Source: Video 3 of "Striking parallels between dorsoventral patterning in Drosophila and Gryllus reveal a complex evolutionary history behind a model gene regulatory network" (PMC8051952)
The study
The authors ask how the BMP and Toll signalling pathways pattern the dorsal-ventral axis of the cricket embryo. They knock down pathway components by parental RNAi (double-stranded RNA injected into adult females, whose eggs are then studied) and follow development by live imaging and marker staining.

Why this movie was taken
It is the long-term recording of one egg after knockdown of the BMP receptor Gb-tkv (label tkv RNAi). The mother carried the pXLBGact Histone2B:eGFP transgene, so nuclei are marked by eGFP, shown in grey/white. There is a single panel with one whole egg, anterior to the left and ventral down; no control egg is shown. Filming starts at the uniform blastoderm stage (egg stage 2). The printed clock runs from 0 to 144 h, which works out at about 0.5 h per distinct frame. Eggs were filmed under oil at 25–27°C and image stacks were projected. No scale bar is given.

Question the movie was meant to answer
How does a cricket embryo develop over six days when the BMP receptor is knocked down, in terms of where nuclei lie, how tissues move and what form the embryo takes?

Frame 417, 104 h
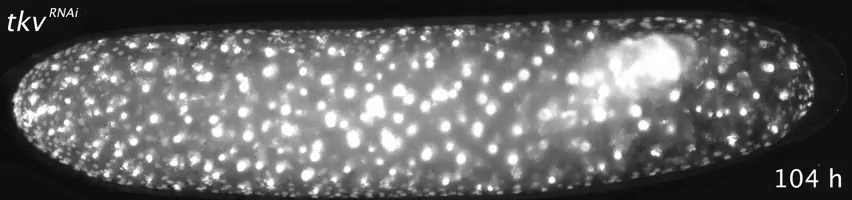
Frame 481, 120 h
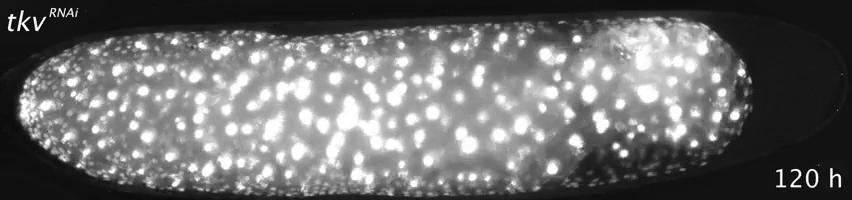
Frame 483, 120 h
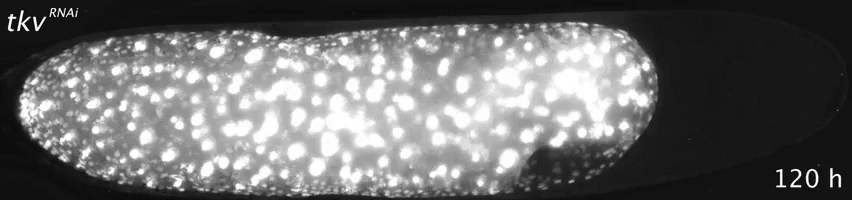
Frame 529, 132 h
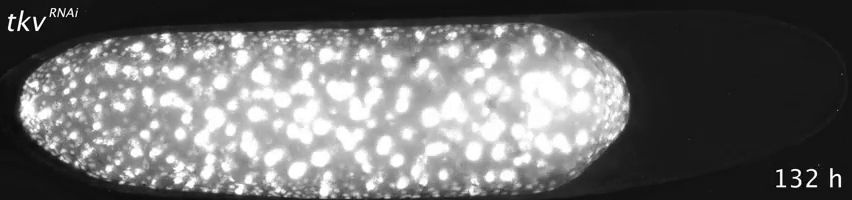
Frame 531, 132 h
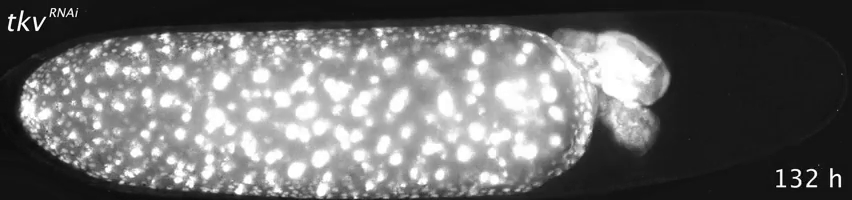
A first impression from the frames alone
Serosal detachment and katatrepsis-like emergence run on a near-normal schedule around an embryo with no visible axis. Seen: contents leave the posterior shell from about 98-100 h, a lobed mass emerges abruptly at the 132 h reading, and by 144 h it has been drawn forward while still attached dorsally. The notes put the interval (about 33 h) close to a control egg of the same study. Inference: the extraembryonic timer and motor may need neither a patterned germband nor normal Tkv-mediated BMP input. Final unfolding into the posterior space does fail, so pulling and embryo extension may be separable.

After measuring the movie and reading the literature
Malformed cricket embryo still breaks out of yolk
In one filmed cricket egg with the BMP receptor knocked down, the badly deformed embryo's outer membrane still pulled off the rear of the egg and the embryo broke out of the yolk about 33 hours later, close to the one normal egg filmed, but through sudden steps and without then stretching into the space.

What could not be tested comes first. This is one tkv-knockdown egg compared with one control, with no force marker, no cutting and no killed egg, so a timer or motor independent of the embryo is not shown.

A cricket embryo normally leaves the yolk in katatrepsis: the serosa loosens from the rear of the egg, contracts forward, the membranes open, and the embryo swings out along the shell. The first reader noticed that a BMP-receptor knockdown egg does a recognisable version of this around a grossly abnormal embryo.

The events are real. Contents leave the posterior shell at about 99 h, retreat slowly to 120 h, and the embryo is outside at 132.5 h. In the one control the interval is about 29-32 h, in a different imaging mode, so 33 h is close. The reader missed that retreat is stepwise: the edge jumps 11% of egg length in one interval at 120.5 h, stalls for 11 h, and recoils at opening and at 140 h. Nuclei shift progressively more toward the rear in five of six blocks, and anterior nuclear patterns exclude a gap of several hours, though not of about 1 h at 120 h. The control reaches the pole in 2-3 h; this embryo has not after 11.5 h and is dragged forward.

The interpretation is partly supported. A serosal motor is plausible: the one late Toll1 egg contracts at both ends without release, and beetle serosa contracts autonomously. Timing independence has counts against it. The Toll1 egg detaches near 35 h, about 12 h after its control, whereas the legend says 20 h for both. About a quarter of 284 tkv eggs never undergo katatrepsis. No 120.5 h-type jump is seen in the control. An absolute near-normal schedule is only bounded. The premise of no axis is too strong: dpp2 embryos keep a sim midline and segment stripes, and only extreme BMP cases are called almost rotationally symmetric.

The paper reports the core event. Its Video 3 legend gives release from yolk and serosa from 132 h, and terminal classes show emerged and non-emerged eggs. I did not find the detachment time, the interval or the steps there. Whether the 120.5 h step is contraction or drainage of a ventral cavity cannot be settled from nuclei.

Overall: a sound observation, largely already stated by the authors, and a modest possible example of a known principle. What is left as new is one egg's timing and stepped retraction. More timed eggs, a myosin reporter and serosal cuts would decide it.

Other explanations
1) The matching interval is coincidence or general egg age and temperature (1 egg vs 1 egg): about 40%, not excluded. The Toll1 delay argues timing can shift when patterning is lost, unless that egg was simply younger; the data cannot say.
2) Residual patterning supplies the trigger: about 40%, compatible with a serosal motor. BMP loss does not prevent a distinct mesodermal domain, and dpp2 embryos keep a sim midline and wg stripes. No marker was imaged in this egg, so 'no visible axis' means only not seen in nuclei.
3) Passive collapse by dehydration or death: about 10%. Against: the shell outline stays full size while contents retract and the egg enlarged at 60-77 h. No killed-egg control.
4) Missing recording time at 120 h: several hours rejected; about 1 h not excluded. As a cause of the jump about 3%, since the edge moved only 3-6 px per interval just before.
5) The 120.5 h step is fluid release from an internal cavity, not contraction: about 35%. A dark ventral cavity is seen before it and shrinks after.

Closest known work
PMC8051952 (opened): the source; same release and terminal classes. Left over: detachment time, interval and steps.
PMC4786423 (opened, passages), nearest independent result: the Tribolium serosa contracts autonomously after Tc-zen2 RNAi even without rupture, stated as conserved with Oncopeltus (Panfilio 2009, not opened). Same principle, actually tested there; here a cricket, a BMP defect, and no test. What is left as new: one egg's timing and stepwise retraction.
PMC9574626 (opened, passages): review of extraembryonic withdrawal; background.
PMC4407881 (opened, passages): Rhodnius katatrepsis, serosa contracts anteriorly; no timing in knockdowns in the passages read.
PMC4423117 (opened by keyword): Oncopeltus DV paper; katatrepsis matched only in references.
PMC4586499 (opened by keyword): only references matched.
PMC10320337: seen in search, not opened.

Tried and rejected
Multi-hour recording gap at 120 h: rejected, about 1 h remains possible. Stage shift: rejected by graded displacement. Absolute schedule: only bounded. No control film spans blastoderm to katatrepsis; the Video 5 control is at ES6-7 at 62 h (legend and) and Video 6 starts at ES8 with opening 53 h later, so control opening is at least about 115 h if ES8 is not earlier than 62 h. 132 h is compatible, but this does not establish a near-normal absolute schedule. Failed unfolding: control needs 2-3 h, tkv egg not done in 11.5 h of film, which then ends. Control gap widths after about 40 h were discarded because fluid seen through the membrane passes the threshold. The Toll1 gap count fell to 0 at 21-33 h because of the dark rim, so its onset (about 35 h) rests on the kymograph and stills too.

